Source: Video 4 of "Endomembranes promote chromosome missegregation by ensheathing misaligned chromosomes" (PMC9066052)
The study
The authors examine chromosomes that are not aligned at the metaphase plate in dividing human cells, and their relation to the intracellular membranes (mainly endoplasmic reticulum, ER) that surround the membrane-free region holding the spindle.

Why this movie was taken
It is an example from live imaging of the spindle assembly checkpoint. The cell is a diploid human RPE-1 cell pretreated with GSK923295, a CENP-E inhibitor (150 nM, 3 h, then washed out), to raise the frequency of misaligned chromosomes. Three grayscale panels show the same cell: left, GFP-Mad2, a checkpoint protein that can be recruited to kinetochores; middle, mCherry-Sec61β, marking the ER; right, DNA stained with SiR-DNA. The printed clock is hh:mm, running from -00:54 to +00:09; in the matching figure, time is relative to anaphase. There are 22 frames, so about 3 min apart if evenly spaced. Scale bar 10 µm.

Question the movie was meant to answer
Where is Mad2 over time, in particular at any chromosome away from the metaphase plate, and how does this relate to the ER and to the course of division?

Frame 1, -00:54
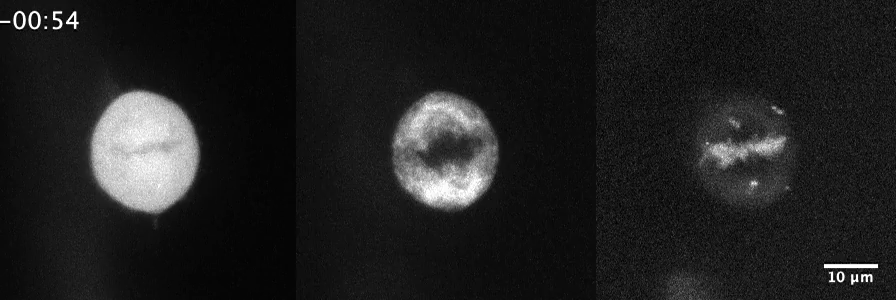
This human RPE-1 cell is in mitosis, when spindle microtubules must attach sister kinetochores to opposite poles before the chromatids separate. Mad2 is the cell's alarm: from other work, unattached kinetochores recruit and convert it into a form that helps inhibit APC/C-Cdc20, keeping cohesin and cyclin B intact and delaying anaphase. CENP-E is the kinetochore motor that carries polar chromosomes to the plate. Inhibiting it and then washing out the drug strands some of them, and the movie asks whether chromosomes lying among ER membranes keep signalling or let the cell divide.

The cell is now rounded and in a metaphase-like state, with most chromosomes in a plate seen edge-on but several DNA bodies left behind on both sides, including one near the cortex. Sec61β shows ER packed around a membrane-poor central zone that holds the plate and presumably the spindle. The stranded chromosomes lie toward or within the ER-rich periphery. Mad2 is mostly a diffuse soluble pool, displaced by the dense chromatin of the plate, with no clear kinetochore foci there. One faint Mad2 streak coincides with the misaligned chromosome on the lower side, suggesting a live checkpoint signal, though it barely exceeds the cytosolic background.

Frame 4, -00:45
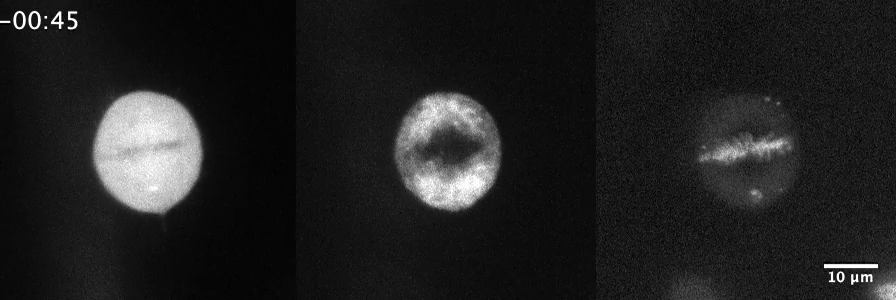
The checkpoint now has a visible source. Mad2 is concentrated in a distinct focus at the misaligned chromosome on the lower side, apparent from -00:51 and steady through -00:45, so at least one of its kinetochores probably lacks stable microtubule attachment. 

Meanwhile the plate becomes straighter and more compact, still without Mad2 foci, consistent with attached kinetochores. The stranded chromosome goes the other way: its DNA shifts about 2 µm farther from the plate, toward the pole and cortex, so it is not congressing. Mad2 comes to lie on the plate-facing side of this DNA, as if the arms were being pushed outward. The DNA body just above the plate is gone by -00:51; it probably congressed as CENP-E activity recovered, though it could have left the focal plane. The rod-like body at the upper cortex shrinks to small specks without detectable Mad2, perhaps also leaving focus.

Sec61β shows the membrane-poor zone little changed in size and shape, while the Mad2-positive chromosome stays outside it in the ER-rich polar cytoplasm. Membranes there might hinder its capture, but this movie shows only the association. Sister chromatids have not separated, as expected if this kinetochore's signal is restraining APC/C.

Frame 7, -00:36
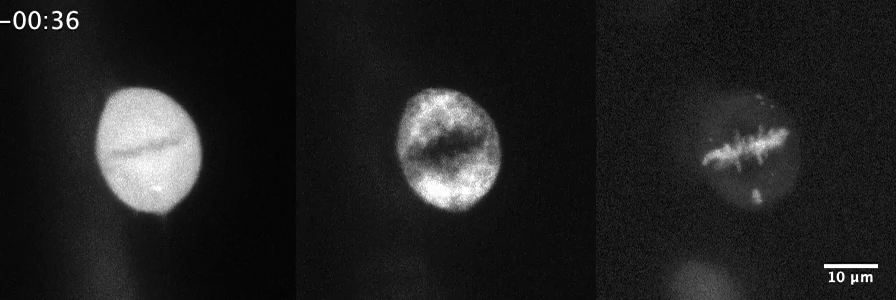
The checkpoint source persists: the stranded chromosome keeps recruiting Mad2 at nearly constant brightness, roughly 15% above the surrounding cytosol, through these nine minutes, while the plate still shows no clear Mad2 foci. The signal forms a bar about 1.5 to 2 µm long, lying across the pole-to-plate direction. That is wide enough for both sister kinetochores, or for one with an enlarged outer layer, but they are not resolved. No chromatids have separated, consistent with continued APC/C inhibition.

The chromosome has not congressed and lies about 9 µm from the plate's midline, near its farthest. From -00:39 its DNA is elongated along the pole-to-plate direction, with Mad2 at the plate-facing end and the arms trailing toward the cortex. The kinetochore may be drawn toward the nearby spindle pole while microtubules push the arms outward, but no microtubules are labelled here.

The plate tilts slightly and arms project from it, suggesting a live, rocking spindle. Sec61β shows the membrane-poor zone tilting with it, at about the same width, which fits the spindle turning as a unit. The Mad2-positive chromosome remains among ER-rich cytoplasm.

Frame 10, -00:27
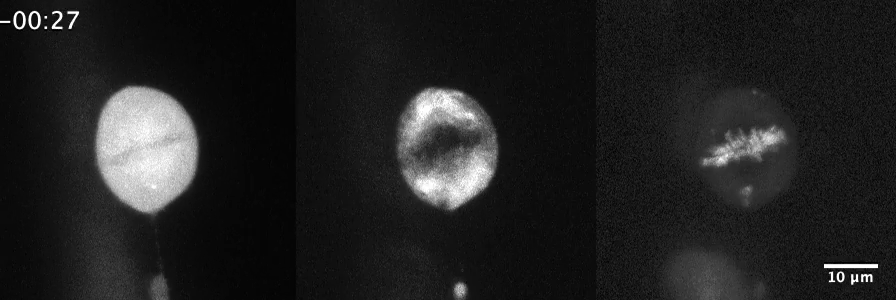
The checkpoint remains engaged, but its source may be shrinking. The stranded chromosome still carries Mad2 at its plate-facing end, as a bar about 2 µm long at -00:33 and -00:30; at -00:30 it has two lobes about 1.2 µm apart, which could be the two sister kinetochores. By -00:27 only a compact dot about 1.1 µm across remains, as bright as before. One guess is that one sister has gained microtubules and shed Mad2 while the other still signals. The chromosome's DNA has dimmed and looks shorter too, so a tilt that takes one sister out of focus is an equal alternative, and one frame cannot show silencing.

The chromosome has not closed on the plate; a gap of about 5 µm remains. Sec61β shows a small membrane-poor notch where it lies, with ER on both sides, which supports its being embedded in the membrane rather than merely near it.

The plate, still without Mad2 foci, looks broader and more ragged at -00:27. It has not split into two chromatid masses, so this is probably spindle tilt or chromosome oscillation, not anaphase. A thin thread from the lower cortex leads to a small body containing GFP and ER, probably cytoplasm on a retraction fibre.

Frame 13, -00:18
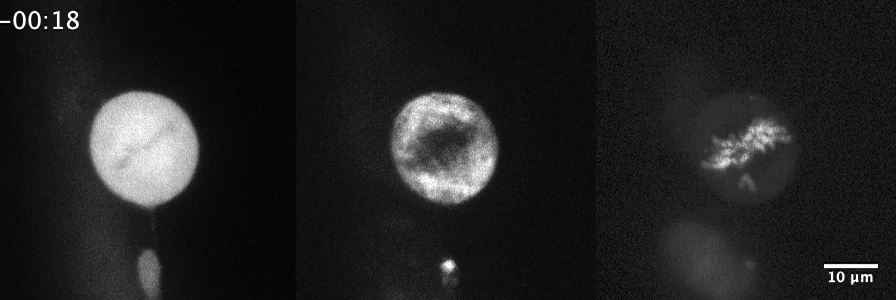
The checkpoint source fades first, and the stranded chromosome then starts toward the plate. Mad2 is only a faint dot at -00:24, and I can see no focus at -00:21 or -00:18. The chromosome's DNA is sharp at -00:24 and still resolved at -00:18, so gross defocus is unlikely to explain the loss, though a small kinetochore could lie out of plane.

Between -00:21 and -00:18 the chromosome's leading edge advances about 2 µm toward the plate, cutting the gap from about 4 to 2 µm, and it becomes a V with its apex leading, consistent with pulling on the centromere. In other RPE-1 cells washed out of this inhibitor, Mad2 also begins to fall on polar kinetochores before their fast movement, as end-on attachments form [PMC12540835]. Mad2 loss reports stable attachment, not biorientation: attachment without biorientation can satisfy the checkpoint [PMC4686852], so a pull from opposite poles is likely but unproven. Sec61β still surrounds the chromosome with ER.

The plate tilts and broadens again but shows no Mad2 foci or chromatid separation. Its broadening narrows the gap a little. If the checkpoint is now silenced, APC/C would still need minutes to degrade securin and cyclin B.

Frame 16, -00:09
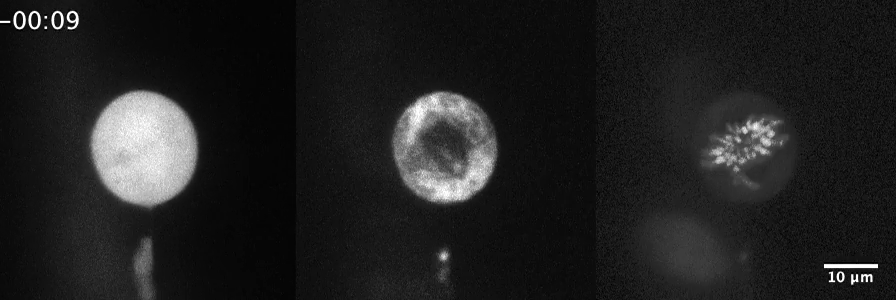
The stranded chromosome no longer shows a checkpoint signal, yet the cell stays in metaphase. Mad2 shows no focus on it at -00:15, -00:12 or -00:09, although its DNA stays resolved, so real Mad2 loss is more likely than a repeated focal miss. Its kinetochores have probably gained microtubules, whether or not they are bioriented. In other RPE-1 cells anaphase follows the last visible Mad2 by about 5 minutes [PMC5966435]; here at least 12 have passed. A signal too weak to see above the bright soluble pool, or one at a kinetochore out of focus, may still be delaying APC/C.

The approach that began at -00:18 has brought the chromosome to the plate's edge, and there it stalls. Its apex nearly meets the plate at -00:15, separates slightly, then appears joined by a small DNA knob at -00:09 with its arm trailing outward. The plate broadens into an oblique ring with a dimmer centre, and the Mad2-poor band over it fades, so the spindle has probably tilted. Tilt contributes to the narrowed gap, but the apex has also come about 3 µm closer to the plate's midline since -00:21.

Sec61β shows the chromosome now at the inner border of the ER, with its arm still bordering membrane, and a faint strand enters the spindle zone nearby at -00:09. One frame cannot show that this strand contacts or restrains it.

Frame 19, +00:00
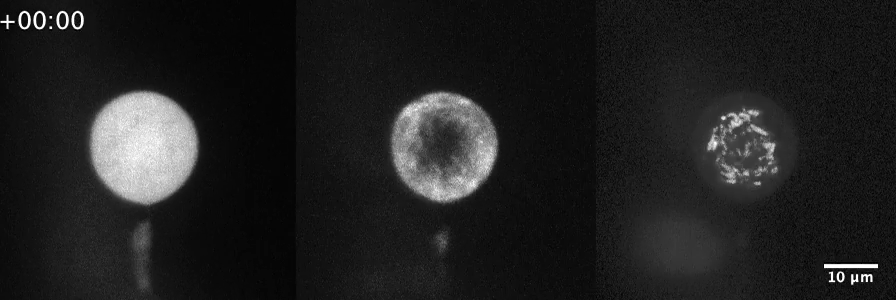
The cell reaches the clock's anaphase onset without a visible checkpoint signal, but with a chromosome still off the plate three minutes earlier. Mad2 shows no clear focus on that chromosome at -00:06 or -00:03. Its DNA is a V with its apex toward the plate at -00:06 and a bent rod at -00:03, with a gap of about 2.5 µm. It therefore had not stably congressed, and its closeness at -00:09 was transient or a matter of view. Anaphase comes 21 to 24 minutes after Mad2 was last seen, much longer than the roughly 5 minutes reported for other RPE-1 cells [PMC5966435]. Some undetected signal probably persisted in between, before APC/C was free to degrade securin and cyclin B and let separase cut cohesin.

Between -00:03 and zero, the compact oblique plate becomes an open ring of short DNA rods about 14 µm across. Sec61β now shows ER more evenly around a rounder membrane-poor centre, so the spindle has probably swung toward the viewing axis. Two separating chromatid sets cannot be resolved from this angle; anaphase rests on the clock. The stranded chromosome can no longer be identified, so it may be hidden, out of focus or within the ring.

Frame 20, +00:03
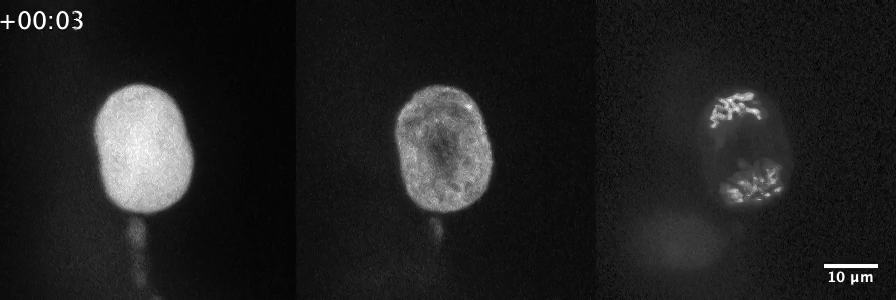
The checkpoint has released, and the cell is now clearly in anaphase. Two DNA masses lie about 14 to 15 µm apart, near opposite ends of the cell, as expected once separase has cut cohesin and the spindle pulls sisters to the poles and lengthens. The cell stretches from round to oval with slightly flattened flanks, probably through spindle elongation and cortical remodelling before furrowing. The study's control RPE-1 example reached only about 10 µm by the first anaphase frame, three minutes after its last intact plate, so the ring at zero was probably already separating, seen obliquely.

Mad2 remains diffuse, with no foci on either mass, so no renewed signal is seen. Sec61β shows ER closing in on a smaller membrane-poor centre between the chromatids, which now lie in the ER-rich ends of the cell.

No separate stranded chromosome is visible, but segregation is not clean. Dim, probably out-of-focus DNA trails from the upper mass toward the equator, and a dim lump projects from the equator-facing edge of the lower, more ragged mass. These may be lagging chromatids or simply arms above or below the focal plane. Either could include the stranded chromosome, and whether its sisters separated cannot be determined.

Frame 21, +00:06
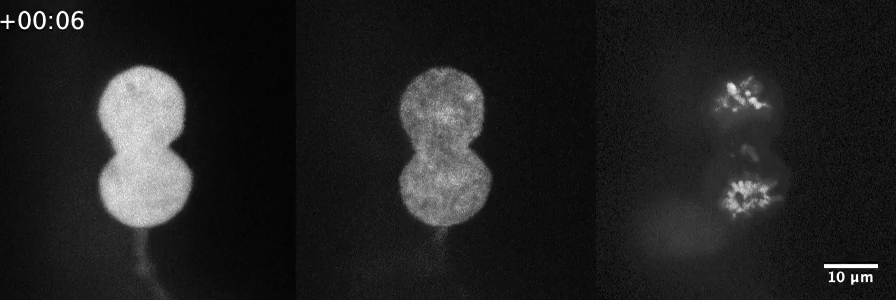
The cell has begun cytokinesis. In late anaphase, midzone microtubules normally direct RhoA to the equator to drive an actomyosin ring, and the waist has pinched from about 17 to 10 µm in three minutes. The DNA masses have moved from about 14 to 15 µm to about 18 µm apart, so the spindle is probably still elongating. The lower mass forms a rosette, probably chromatids gathered around their pole.

A dim DNA rod, 3 to 4 µm long, now lies between them, with one end at the furrow and the rest just inside the lower daughter. It is probably a lagging chromosome or chromatid, though weak and perhaps out of focus. It may be the dim lump that projected from the lower mass at +00:03, left behind as that mass moved poleward. Merotelic attachment could explain it, since that can satisfy the checkpoint yet stall segregation. It may also be the formerly stranded chromosome, but its identity cannot be traced through the ring at zero.

Mad2 stays diffuse, without foci even there. Sec61β shows the central membrane-poor zone filled with ER, as the spindle's exclusion of membrane ends.

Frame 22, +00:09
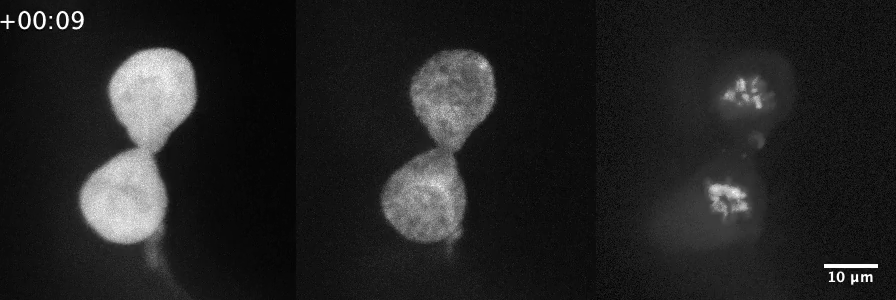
The cell is completing furrow ingression. The waist has narrowed from about 10 to 3 µm in three minutes, leaving a thin bridge that still holds ER, as expected if the actomyosin ring is closing around the compacting midzone. The DNA masses have separated only a little more, from about 18 to 20 µm, less than in the previous interval, while the daughters draw farther apart, so spindle elongation is probably slowing.

A dim, now cup-shaped DNA body lies just on the upper daughter's side of the bridge, with a couple of faint specks closer to the bridge and lower daughter. If it is the rod seen at +00:06, it has crossed to the other side, either by moving or by being sorted there as the furrow closed. Outside the main mass, it could later form a micronucleus, though none is shown. Its link to the stranded chromosome remains unproven.

Mad2 shows no foci on any DNA. Sec61β brightens along the midzone-facing side of the lower chromatids, possibly early envelope reassembly. Overall, Mad2 marked the ER-embedded chromosome, then disappeared before alignment, and the cell divided after a delay.

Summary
The spindle assembly checkpoint holds sister chromatids together while unattached kinetochores recruit Mad2. In this CENP-E-inhibited and washed-out cell, most chromosomes were already in a plate at -00:54, inside a membrane-poor zone bounded by Sec61β-marked ER. A few DNA bodies remained outside. One above the plate disappeared by -00:51, probably by congressing. Another, on the lower side, first shifted 2 to 3 µm farther from the plate, stayed among ER, and carried a Mad2 focus from -00:51 to -00:27, compact by -00:27, faint at -00:24 and undetectable from -00:21. No chromatids separated during this time, consistent with APC/C inhibition. Only after Mad2 faded did the chromosome bend into a V and advance about 3 µm to the plate's edge by -00:15. There it stalled, and at -00:03 a gap remained. The spindle probably tilted, which complicates these late positions. Anaphase began by the clock at 00:00, and two chromatid masses were obvious at +00:03. ER filled the central zone as the furrow formed at +00:06, leaving a thin bridge at +00:09 and a dim DNA body near it.

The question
Partly answered. Mad2 was mainly diffuse, but concentrated on the misaligned chromosome lying among ER (-00:51 to -00:27, at nearly constant brightness), with no clear foci on the plate. The focus vanished by -00:21, and anaphase followed about 20 minutes later although the chromosome was still off the plate at -00:03. Thus an ER-associated chromosome can signal, and losing visible Mad2 did not require alignment. In other RPE-1 cells anaphase follows the last Mad2 by about 5 minutes [PMC5966435], so a weaker or out-of-focus signal may have persisted here. The movie does not show that ER delayed capture or caused Mad2 loss: microtubules are unlabelled and ER was not manipulated. Defocus and spindle tilt limit tracking, and the chromosome's fate after -00:03 is unknown.

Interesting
1. Mad2 loss preceded the stranded chromosome's move toward the plate, and its shape went from compact to elongated to a V with the Mad2-positive end or apex leading. Attachment may have come first and pulled the centromere while ER or outward forces held back the arms. The order is fairly certain, the cause is not. Label microtubules and centromeres, then displace ER or cut the arms with a laser.

2. A dim DNA body lay near the furrow at +00:06 and +00:09, without Mad2. It could be a merotelic laggard that becomes a micronucleus. In the study's other example, the ensheathed chromosome instead stayed on one pole's side and went to one daughter. I am moderately sure this is lagging DNA, but not that it is the stranded chromosome. Follow a photo-marked chromosome in 3D into interphase.

3. A rod-like DNA body at the upper cortex shrank to specks after -00:51, faintly visible until about -00:12, and never showed Mad2. It may be an attached chromosome leaving focus, acentric fragments or DNA outside the cell; confidence is low. Centromere and plasma-membrane labels in z-stacks would distinguish these.

